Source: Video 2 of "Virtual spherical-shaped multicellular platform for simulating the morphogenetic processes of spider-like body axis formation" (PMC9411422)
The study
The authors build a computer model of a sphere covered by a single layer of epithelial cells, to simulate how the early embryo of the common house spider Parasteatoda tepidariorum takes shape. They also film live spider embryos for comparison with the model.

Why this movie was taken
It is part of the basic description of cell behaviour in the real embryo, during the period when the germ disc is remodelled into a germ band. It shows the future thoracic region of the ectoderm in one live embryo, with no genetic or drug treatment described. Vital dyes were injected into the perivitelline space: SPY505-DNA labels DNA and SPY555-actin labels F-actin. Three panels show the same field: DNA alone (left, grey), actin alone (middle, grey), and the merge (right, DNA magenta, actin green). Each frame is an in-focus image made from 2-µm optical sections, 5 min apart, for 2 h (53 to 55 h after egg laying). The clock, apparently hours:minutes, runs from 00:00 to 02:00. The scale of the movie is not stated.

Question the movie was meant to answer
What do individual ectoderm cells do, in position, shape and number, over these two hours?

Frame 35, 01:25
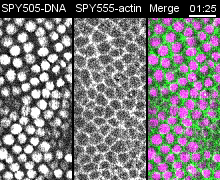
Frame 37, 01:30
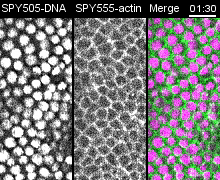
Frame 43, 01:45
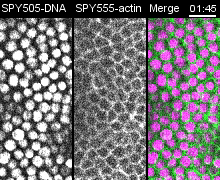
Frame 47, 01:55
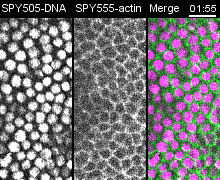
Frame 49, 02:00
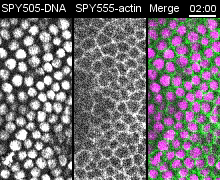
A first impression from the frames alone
One sister nucleus shrinks and fades while its sibling stays bright. Seen: the pair can be followed from 00:40. Both nuclei refill to a similar round form by about 01:05-01:20. From about 01:35 the sister nearer the midline of the panel loses area and brightness, and by 01:55-02:00 it is a small faint body. Its sibling, touching or close by, stays large and bright. The notes treated late dimming in this area as a general focus shift, but this nucleus does not clearly recover at 02:00. Inference: one daughter may be leaving the apical level of the layer (ingression, delamination, or early loss in a crowded sheet) soon after birth. That would mean division adds cells without every daughter staying in the surface sheet. A fixed tilt of the pair or a small focus shift could also produce it.

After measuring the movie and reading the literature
One of two sister nuclei fades from view
In one live spider embryo, one of two newly born neighbouring cells has a nucleus that steadily shrinks and dims while its sister's stays bright; it probably sinks deeper, but its depth was not measured and nothing shows that the cell leaves the surface layer.

The spider germ band forms as cells divide and squeeze past one another in a sheet. The first reader saw one daughter of a division fade while its sister stayed bright. This is real, in one of four sister pairs checked, in one embryo.

The deciding test cannot be run: the movie contains contrast-adjusted projections of 2-um sections, so neither depth nor true total DNA can be read. A second test, whether the apical face shrinks along with the nucleus, did not support active exit. The outline is small at 105-120 min (44-63 px against 106-126 px for the sister), but it was already small at 60-75 min, when the nucleus was bright, and measured large at 80, 85, 95 and 100 min, probably through leaking borders.

What is seen is the nucleus. Its visible area falls from 0.94 of its sister's at 55-60 min to 0.40 at 115-120 min, and its displayed DNA signal from 0.93 to 0.33. Of 57 interior nuclei it has the lowest late/early DNA ratio (0.71; next 0.82), and the late difference survives every threshold. Divergence begins by 65-75 min, so the first reader's "similar until 01:20" is wrong.

A regional focus shift is a poor sole cause. Actin blurs from the left after 90 min, but the 20 nuclei in the most blurred third keep their DNA signal, none below 0.90, and this nucleus is mid-ranked for blur. The touching sister is unchanged. Overlap by neighbours, or a projection fault limited to one nucleus, remains possible. Death is unlikely: nothing condenses or fragments.

The other three pairs end equal (1.03, 0.97, 1.00). One of them, pair 3, was unequal earlier (DNA ratio 0.67) and evened out (0.91). Among the 16 largest falls in the field, 6 partly recovered and 10 did not. Only about 20 min of strong fading were filmed, so recovery here cannot be excluded.

The likeliest reading, an inference, is that one nucleus sinks below its sibling's. Nuclei moving separately in depth after division are known; the nearest paper opened is on zebrafish retina, with measured depth. What is left as new is one possible example in spider ectoderm. Internalization in Parasteatoda is described at the germ-disc centre and rim.

The source paper's Fig. 1D numbers both daughters and keeps the dim one inside the group at 120 min. Fig. 1E follows other divisions and stops at 60 min. Extrusion appears only in the model. The fading is not discussed in the passages read.

The original z-stacks, continued beyond 55 h, would decide.

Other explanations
1. Regional focus or projection failure as sole cause (about 0.15). For: actin blurs from 90 min, from the left edge (29 to 14) into this cell's column (about 30 to 19). Against: the 20 nuclei in the most blurred third keep a median DNA ratio of 0.98, lowest 0.90; this nucleus ranks 31 of 57 for local actin change; DNA and actin-sharpness changes correlate negatively (rho -0.36). A fault confined to one nucleus is not excluded.
2. Committed ingression/delamination (about 0.15, a subset of deeper nuclear movement). For: nucleus and outline both small at the end. Against: the outline persists at 120 min, was small an hour earlier, the authors still count the cell, and no disappearance is filmed.
3. Overlap or squeezing by neighbouring nuclei (about 0.15 alone): bright neighbours touch it; cannot be separated without z-sections.
4. Death (about 0.05): no condensation or fragments seen.
5. Tracking error (under 0.03): manual and automatic tracks agree and the paper's labels give the same pair.

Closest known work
PMC7538155 (opened), nearest: zebrafish retina nuclei move stochastically in depth after division, with crowding as a driver; Fig. 3B follows two sisters. Same: independent movement of nuclei after division (if the reading here is right). Differs: true 3D, pseudostratified vertebrate tissue. Left as new: only a single possible example in spider ectoderm.
PMC5702049 (opened): intestinal organoids; 30% of sisters separate after division, with nuclear migration and unequal basal tethering.
PMC4618530 (opened): spider gastrulation; internalization at blastopore, rim/ring, caudal end, or as early single cells; rim in Parasteatoda. No lone thoracic daughter in the passages read.
PMC9535882 (opened): Parasteatoda internalization at germ-disc centre and rim, earlier stage.
Abstracts only: PMC544935 (spider neural precursor groups), PMC12571905 and PMC12185762 (live extrusion; apical size reduction under crowding).
Hemmi et al. 2018, cited by the source for this stage, was not found in my searches and not read.

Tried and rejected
Regional focus as sole cause: disfavoured. Threshold dependence of the late difference: rejected. General sister asymmetry: 3 of 3 control pairs end equal. Progressive apical constriction: 24 repeats with jittered seeds and three smoothing widths gave small outlines at 60-75, 90 and 105-120 min but large ones at 80, 85, 95 and 100 min, so no steady shrinkage is shown. My first draft said two of three control pairs were temporarily unequal; narrowed to one, because pair 5's early value is doubtful. Bottom-edge shrinkages set aside as frame-edge effects.

